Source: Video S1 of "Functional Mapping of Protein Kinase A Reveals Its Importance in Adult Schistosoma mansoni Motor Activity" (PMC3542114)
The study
The authors use antibodies that detect only phosphorylated (activated) PKA to map where the kinase is active in whole adult male and female worms, and use drugs to alter PKA activity in live worms.

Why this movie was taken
It belongs to the behavioural tests on live worms. Adult worms freshly recovered from infected mice (Belo Horizonte strain) were kept in DMEM in wells of a 12-well plate, equilibrated at 28°C for 30 min, then treated. Forskolin activates adenylyl cyclase, which makes cAMP, which activates PKA. Three wells are shown side by side: left, control (DMSO vehicle); middle, 50 µM forskolin; right, 100 µM forskolin; all at 20 min of exposure. Filmed for about 1 min with a colour video camera on a dissecting microscope. There is no fluorescent marker; the colours report nothing. Each panel has a printed clock, apparently h;min;s;frame, running from 0 to 48 s. No scale bar. The methods describe worm pairs; several worms are visible per well.

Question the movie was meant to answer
Do the movements or body posture of adult worms differ between vehicle and the two forskolin doses, and if so, how?

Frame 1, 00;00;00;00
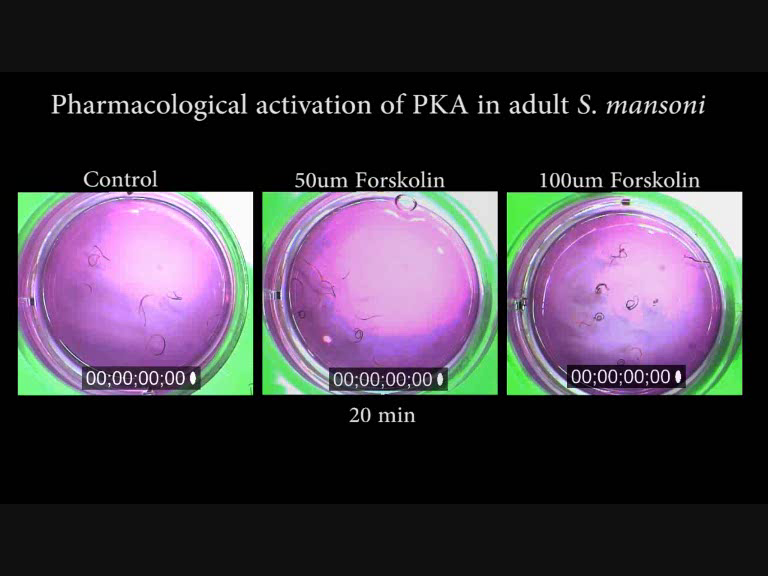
Adult *Schistosoma mansoni* are flatworms that live in the blood vessels around the gut, and they move with a body wall of circular, longitudinal and dorsoventral muscle beneath a living tegument. Nerve cords running from the cerebral ganglia coordinate these layers: longitudinal fibres shorten and bend the body, while circular fibres lengthen it. From other work, serotonin stimulates schistosome movement and raises cAMP, so PKA could tune the muscle, the neurons that drive it, or both. Forskolin bypasses the receptor and activates adenylyl cyclase directly, so the wells test whether raising cAMP changes motor output.

These worms have already had 20 minutes of exposure, so any early response is past and no pre-drug baseline is shown. Under vehicle, several worms lie extended in loose arcs, and one forms a wide open ring. At 50 µM postures are mixed, with long, wavy bodies near the wall and a couple of small rings. At 100 µM more worms are wound into compact loops, although at least one near the edge stays stretched out. Tighter coiling probably reflects stronger or less balanced longitudinal contraction, but sex, pairing or chance could also contribute. One frame cannot separate a held coil from a passing bend, so movement remains unknown.

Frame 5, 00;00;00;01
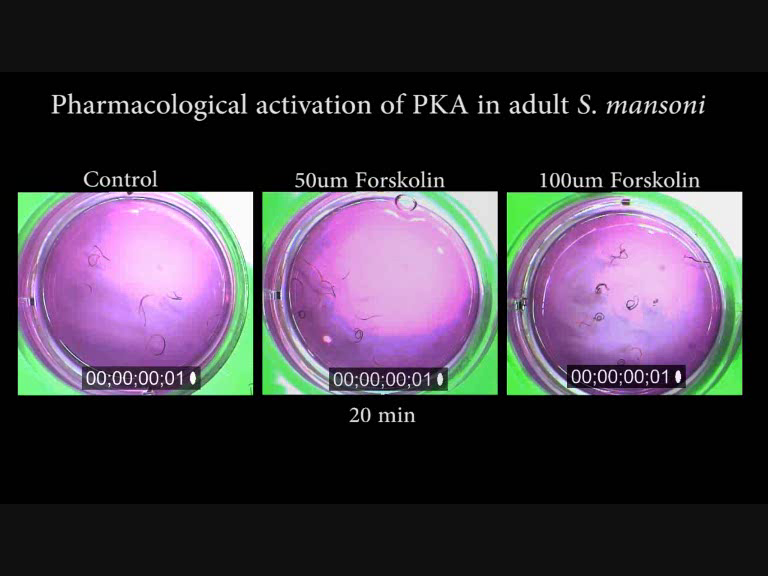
The worms hold the same postures in all three wells, which is expected because the clock has advanced by only one frame, a few hundredths of a second. Schistosome body-wall muscle generally bends and lengthens the worm over fractions of a second to seconds, so even an active animal would barely shift in this time. The open ring under vehicle, the wavy bodies near the wall at 50 µM and the compact coils at 100 µM all keep their outlines.

This stillness therefore says nothing yet about paralysis or hyperactivity at either dose. It also cannot show whether the coils at 100 µM are held by sustained longitudinal contraction, as raised cAMP and PKA activity might produce, or are bends caught in passing. Comparing the same worms seconds apart would begin to separate these.

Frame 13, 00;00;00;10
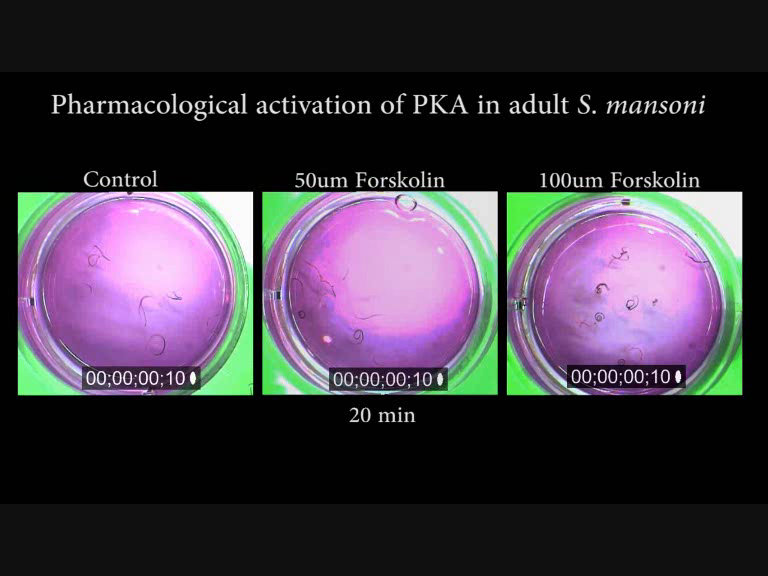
At least some forskolin-treated worms can still move their body wall: within about a third of a second, the stretched worm at the edge of the 100 µM well bends from a fairly straight line into a shallow arc. A bend this quick is most simply explained by longitudinal muscle shortening along one side while the other side lengthens, so 20 minutes at the higher dose has not paralysed every animal. At 50 µM, one small ring loosens into a more open spiral, so that coil was probably a passing bend rather than a fixed contraction.

The compact coils in the middle of the 100 µM well keep their shape, and the vehicle worms, including the open ring, barely shift. Raised cAMP may be making some worms more active while others hold tone, but an interval this short could equally catch ordinary differences between individuals. It does not yet show an effect of dose.

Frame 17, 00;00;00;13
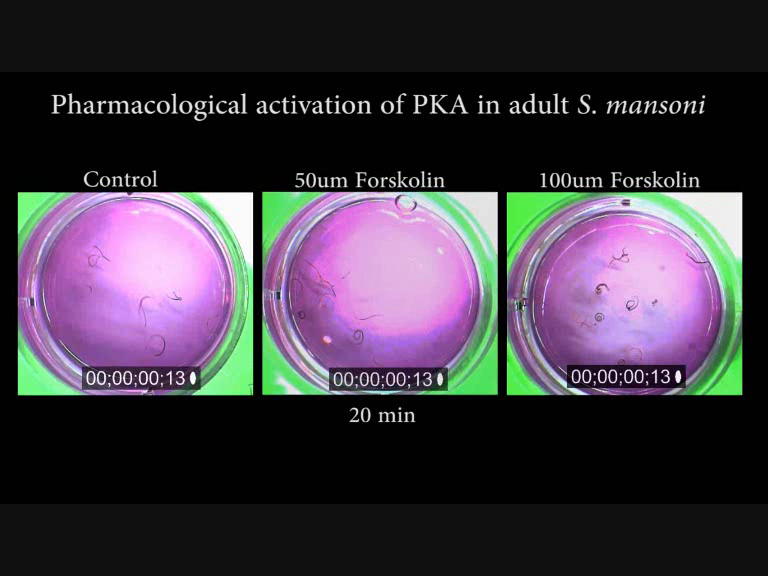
The stretched worm at the edge of the 100 µM well is still bending: in about a tenth of a second its shallow arc deepens slightly, continuing the earlier movement in the same direction. This suggests that longitudinal muscle on the inner side of the bend is still shortening, so the worm is making an active bend rather than holding a fixed posture. In the tangled group near the top of that well, the thin bodies also shift slightly against each other, though the change is close to the limit of what can be resolved.

The compact coils nearby keep their shape, as do the vehicle worms and those at 50 µM. High-dose worms therefore differ among themselves, some bending while others stay coiled. Raised cAMP could be increasing both motor drive and muscle tone, but so brief an interval cannot show that the coils are sustained or that bending is faster than in vehicle.

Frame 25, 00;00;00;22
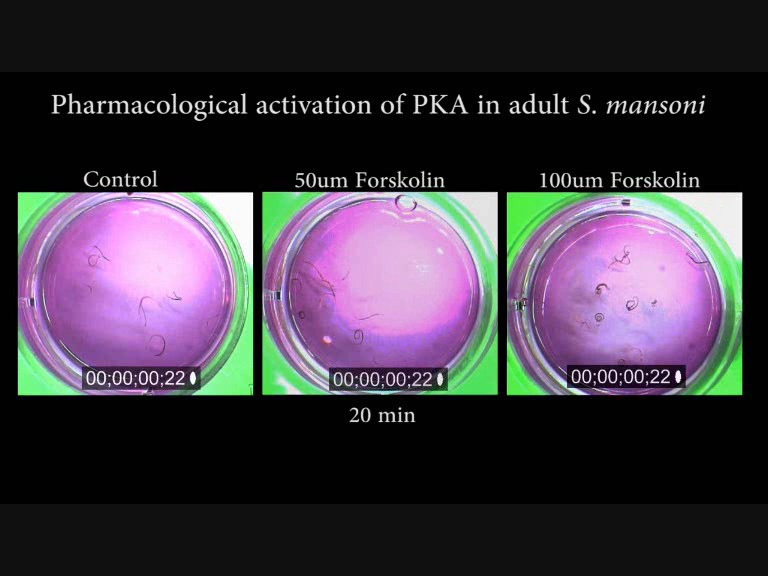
Some worms at 100 µM are moving actively while their neighbours stay coiled. In the tangled group near the top of that well, the slender bodies rearrange over about a third of a second: one end lifts away from the tangle and another stretches out, step by step in the same direction. This supports the faint shift noted earlier as real movement. Probably longitudinal muscle is bending one stretch of body while circular muscle lengthens another. The faint, thin worm beside the tight spiral also changes outline slightly.

The tight spiral and the neighbouring thick, hooked worm barely change, so the coils have now lasted most of a second. That fits sustained longitudinal tone, but a resting posture would look the same. At 50 µM, the long bodies near the wall shift a little and the small ring beside them appears to tighten, whereas vehicle worms hardly move. More movement with forskolin fits cAMP/PKA raising motor drive, though under a second of footage cannot establish a dose effect.

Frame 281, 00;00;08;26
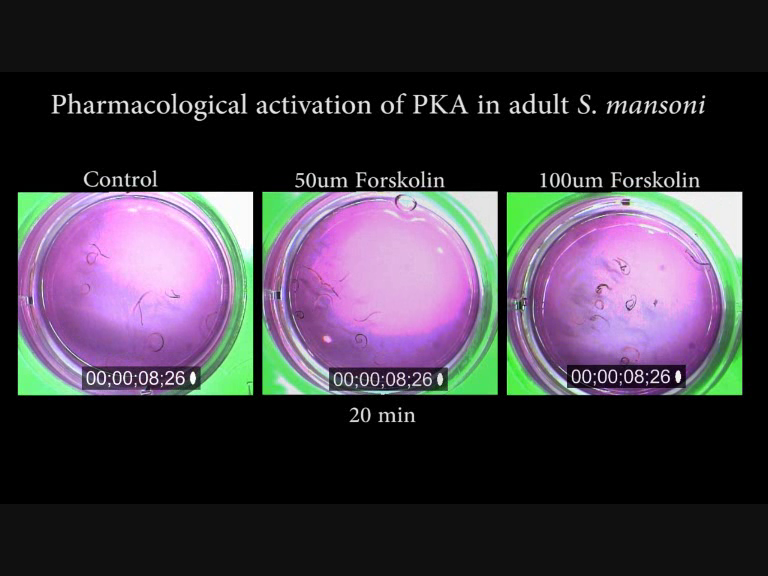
Forskolin-treated worms alternate between coiling and uncoiling, and one at 100 µM also travels. The thin worm beside the tight spiral crosses it by about 4 s, emerges on its far side and curls into a small loop next to the thick hooked worm, so its bending carries it nearly a body length. The spiral worm only loosens its outer turn for most of this time, then springs open into a hook within about a tenth of a second at the end. Its coil was therefore held tone that can be released, not a fixed contracture; so fast an opening probably adds recoil of the fluid-filled body to muscle relaxation. The tangled group draws into a narrower bundle, and the worm at the edge curves along the wall.

At 50 µM, the free coil opens into a wide hook by about 3 s, winds tight again by about 5 s and is loosening once more, while the long bodies near the wall rearrange. Vehicle worms change slowly: the central hooked worm straightens somewhat, and the faint worm at the left appears more ring-shaped, although a small shift of plate and lighting near 8 s makes that less certain. They are slow rather than still. More frequent bending with forskolin fits raised cAMP acting through nerves, muscle or both.

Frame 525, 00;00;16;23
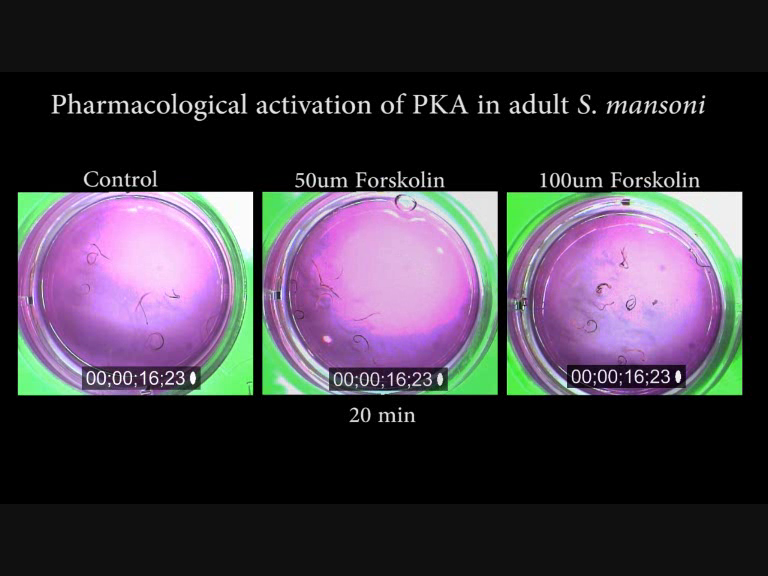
At 100 µM, the slender worms keep recoiling and extending in place, so forskolin has left them able to reverse their bends. The worm that had unwound into an open hook has curled into a ring again, the thin worm beside it has gone from a loop to a stretched, wavy line, and the bundled group has splayed its ends apart. Longitudinal muscle is probably contracting and relaxing alternately along different stretches of body. Some of this reshaping occurs within the last second.

The thick hooked worm and the compact loop near it have kept much the same outline, so the response is uneven. Greater tone or body type (thick males, slender females) could explain this, but sex is not resolved here.

At 50 µM, the curled worm has opened into a hook and the bodies near the wall have shifted. Vehicle worms mostly retain their postures, although the large ring closes somewhat. This strengthens the case that raised cAMP increases motor drive, but with few worms and no baseline, a graded dose effect remains unproven.

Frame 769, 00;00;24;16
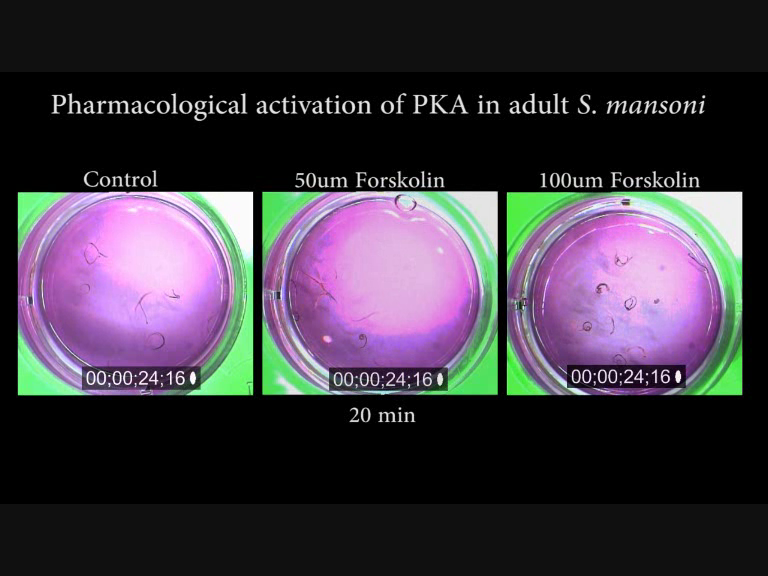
Forskolin-treated worms are cycling between coiled and open postures. At 100 µM, the worm that began as a tight spiral, then opened and partly recurled, winds from a ring into a small coil in about one second near 17 s and holds it for the following seven. Its longitudinal muscle can therefore shorten, relax and shorten again, then keep its tone, which argues against a fixed contracture. The thin worm has travelled again, away from the thick hooked worm to lie level with the coil, and in the last second it opens from a loop into a shallow arc. The slender bodies above close into a loop while the worm at the wall straightens.

The thick hooked worm and the compact loop largely hold their shapes, so mobility and maintained posture coexist at this dose. At 50 µM, the open hook has curled tightly and the long bodies near the wall have rearranged. One vehicle worm, lying against a neighbour, springs from a small loop into a much larger one within about half a second near 22.5 s, then stays there; the others change little. Fast shape changes thus need no forskolin, but they are rare under vehicle and repeated in treated wells. Raised cAMP acting through PKA probably promotes repeated bending and coiling, by way of muscle or its innervation, with the doses not clearly separable.

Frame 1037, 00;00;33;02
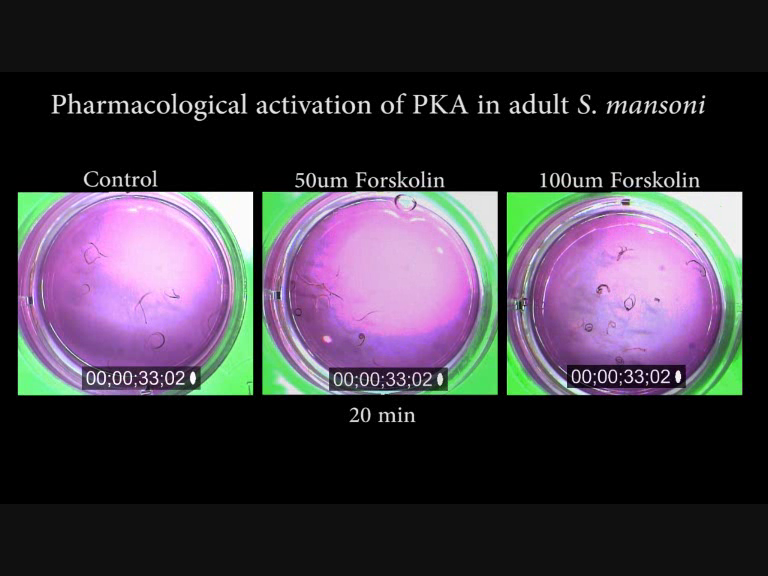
Worms at 100 µM keep alternating between contraction and extension. The thin worm beside the small coil spends about three seconds bent into a kinked zigzag, then within the last second curls into a hooked loop. The zigzag suggests that longitudinal muscle was shortening on opposite sides of neighbouring body regions. In that same second, the slender group above collapses from a loop into a narrow, branched bundle. Over the longer interval, the wall worm has bent from nearly straight into a strong arch, and a curved worm low in the well has straightened. Such reversals require longitudinal muscle to relax as well as shorten, probably with circular muscle helping to extend the body.

The small coil persists, as do the thick hook and compact loop, so posture holding remains uneven. At 50 µM, the wall group has rearranged, and the free coil has opened near 27 s and wound tight again by about 32 s. The slender worm in the open has lain there from the start of the film, swaying in place rather than crawling. Vehicle worms mostly keep their postures, including the one that recently opened its loop. This again fits cAMP/PKA promoting motor drive in muscle or its nerves, without a clear difference between doses.

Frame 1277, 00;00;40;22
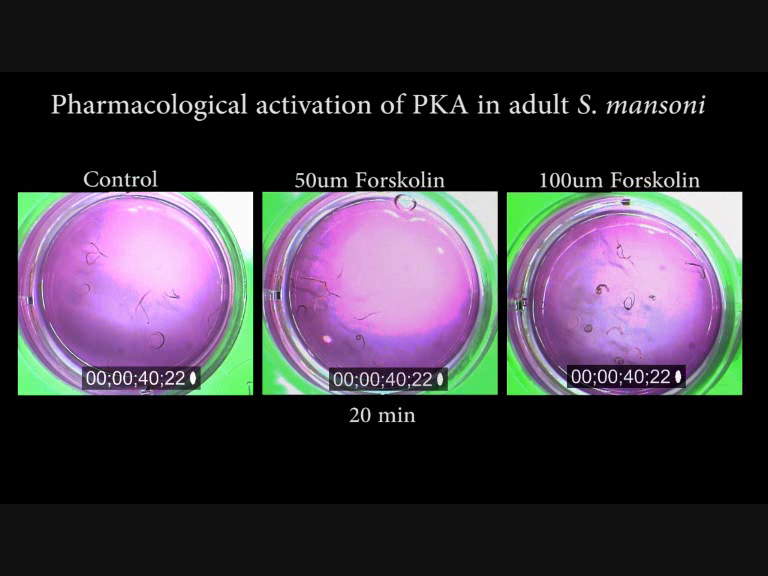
At 100 µM, the slender worms are still driving fast, reversible bends after 40 seconds, with no sign of fatigue or seizing up. Within the last second, the group near the top opens from a tangled loop into a long curved strand, while the thin worm beside the small coil goes from a zigzag to an arch. It was also zigzagged a few seconds before the last view, so this pattern recurs, probably as neighbouring regions of longitudinal muscle shorten on opposite sides and then relax. Since the previous view, the wall worm has folded its arch into a sharp bend, and the low worm has curved again.

The small coil has stayed wound since about 18 seconds, so the worm that once opened can also hold tone, as the thick hook and, for the most part, the compact loop do. At 50 µM, the wall group has rearranged. The free coil there loosens near 36 seconds and rewinds by about 39, leaving its free end straighter than before; its muscle is cycling rather than holding. The slender worm in the open keeps its place. Vehicle worms change only modestly. Stronger motor drive through cAMP/PKA remains the likeliest reading, with dose unresolved.

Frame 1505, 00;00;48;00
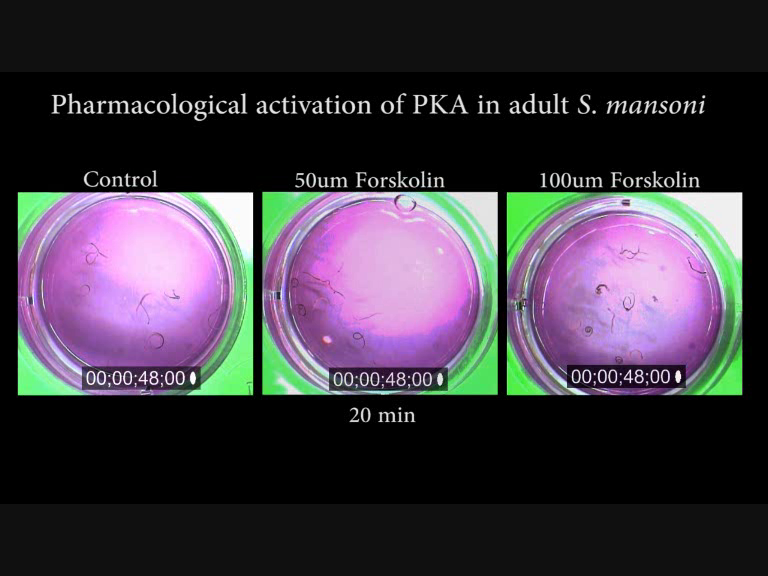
Forskolin-treated worms are still bending and extending at the end of the recording, so this motor drive lasts throughout the clip. At 100 µM, the slender group gathers into a compact bundle and in the last second stretches sideways and splays its ends, while the thin worm beside the small coil goes from an arc to a wavy line. The wall worm straightens out of its sharp bend and then curves the opposite way, so longitudinal shortening has passed from one side of the body to the other. The small coil persists but loosens its outer turn; the thick hook holds, and the compact loop has only slowly lengthened.

At 50 µM, the curled worm has loosened into a wider loop after several partial openings, and the wall group has rearranged. Under vehicle, postures barely change, and the large ring keeps nearly the same size and shape. Over the film, active worms in both forskolin wells changed roughly 10–40% of their outline from one second to the next, against about 1–4% for vehicle worms, although some treated worms were as quiet as vehicle. Forskolin therefore goes with more frequent reshaping, and with coiling in some worms, rather than paralysis. This fits cAMP/PKA acting on muscle or its nerves, but the movie cannot place the site, prove PKA is required or establish a dose difference.

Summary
Adult *S. mansoni* bend with longitudinal body-wall muscle and lengthen with circular muscle, both under nervous control. Forskolin should raise cAMP and activate PKA in muscle, nerves or both; neither is measured here, but in other work 50 and 100 µM raised PKA activity in adult pairs after 2 h (PMC2724707). Under vehicle, most worms keep their postures for 48 s. The large ring tightens slightly in the first 16 s and then holds, and one worm springs into a larger loop near 22.5 s. At 50 µM, the free coil opens and rewinds again and again, for example open at 3 s, tight at 5 s, open at 17 s and tight by 20 s, while the wall group rearranges. At 100 µM, the slender group repeatedly bundles and splays, and the wall worm arches one way and later the other. One dark spiral springs open near 9 s, recoils near 17 s and then stays wound; its thin neighbour, a separate worm that can be followed throughout, crosses it and travels about a body length. The thick hook holds and the compact loop changes slowly.

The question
Yes for movement, with limits. Most of the slender or freely coiling forskolin-treated worms reshape far more than vehicle worms: their outlines change by roughly 10–40% from one second to the next, against about 1–4% under vehicle. Treated worms are not all active: the thick hook and compact loop at 100 µM and the small ring by the wall at 50 µM are as quiet as vehicle worms. Posture differs less clearly: more compact coils appear at 100 µM from the start, but vehicle worms also form rings. The liveliest group is at 100 µM, yet the two forskolin wells overlap, so no graded dose effect is established. There is one well per condition, few worms, no baseline and unresolved sex.

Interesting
1. Neighbours at 100 µM differ: slender worms bend repeatedly, while the thick hook and compact loop change little. Sex, pairing or drug uptake could set sensitivity. I am confident of the difference, not its cause. Test: film separated males, females and pairs, then stain each for phosphorylated PKA.

2. Coiling is cyclic in one worm and sustained in another. The 50 µM coil opens and rewinds every several seconds; the 100 µM coil stays wound for some 30 s after springing open earlier. Elsewhere, inhibiting protein kinase C gives persistent coiling (PMC4055629), so coiling alone does not point to PKA. The timing is clear; the cause is a guess. Test: score coil duration with forskolin, with and without a PKA inhibitor.

3. Vigorous bending produces little travel, except in the thin worm at 100 µM. That worm passes through a zigzag near 30 s and again near 40 s, suggesting that neighbouring body regions contract on opposite sides. Poorly coordinated waves or weak sucker grip could limit progress. Confidence in the mechanism is low at this resolution. Test: film single worms at higher magnification on smooth and textured surfaces, tracking midlines and sucker attachment.

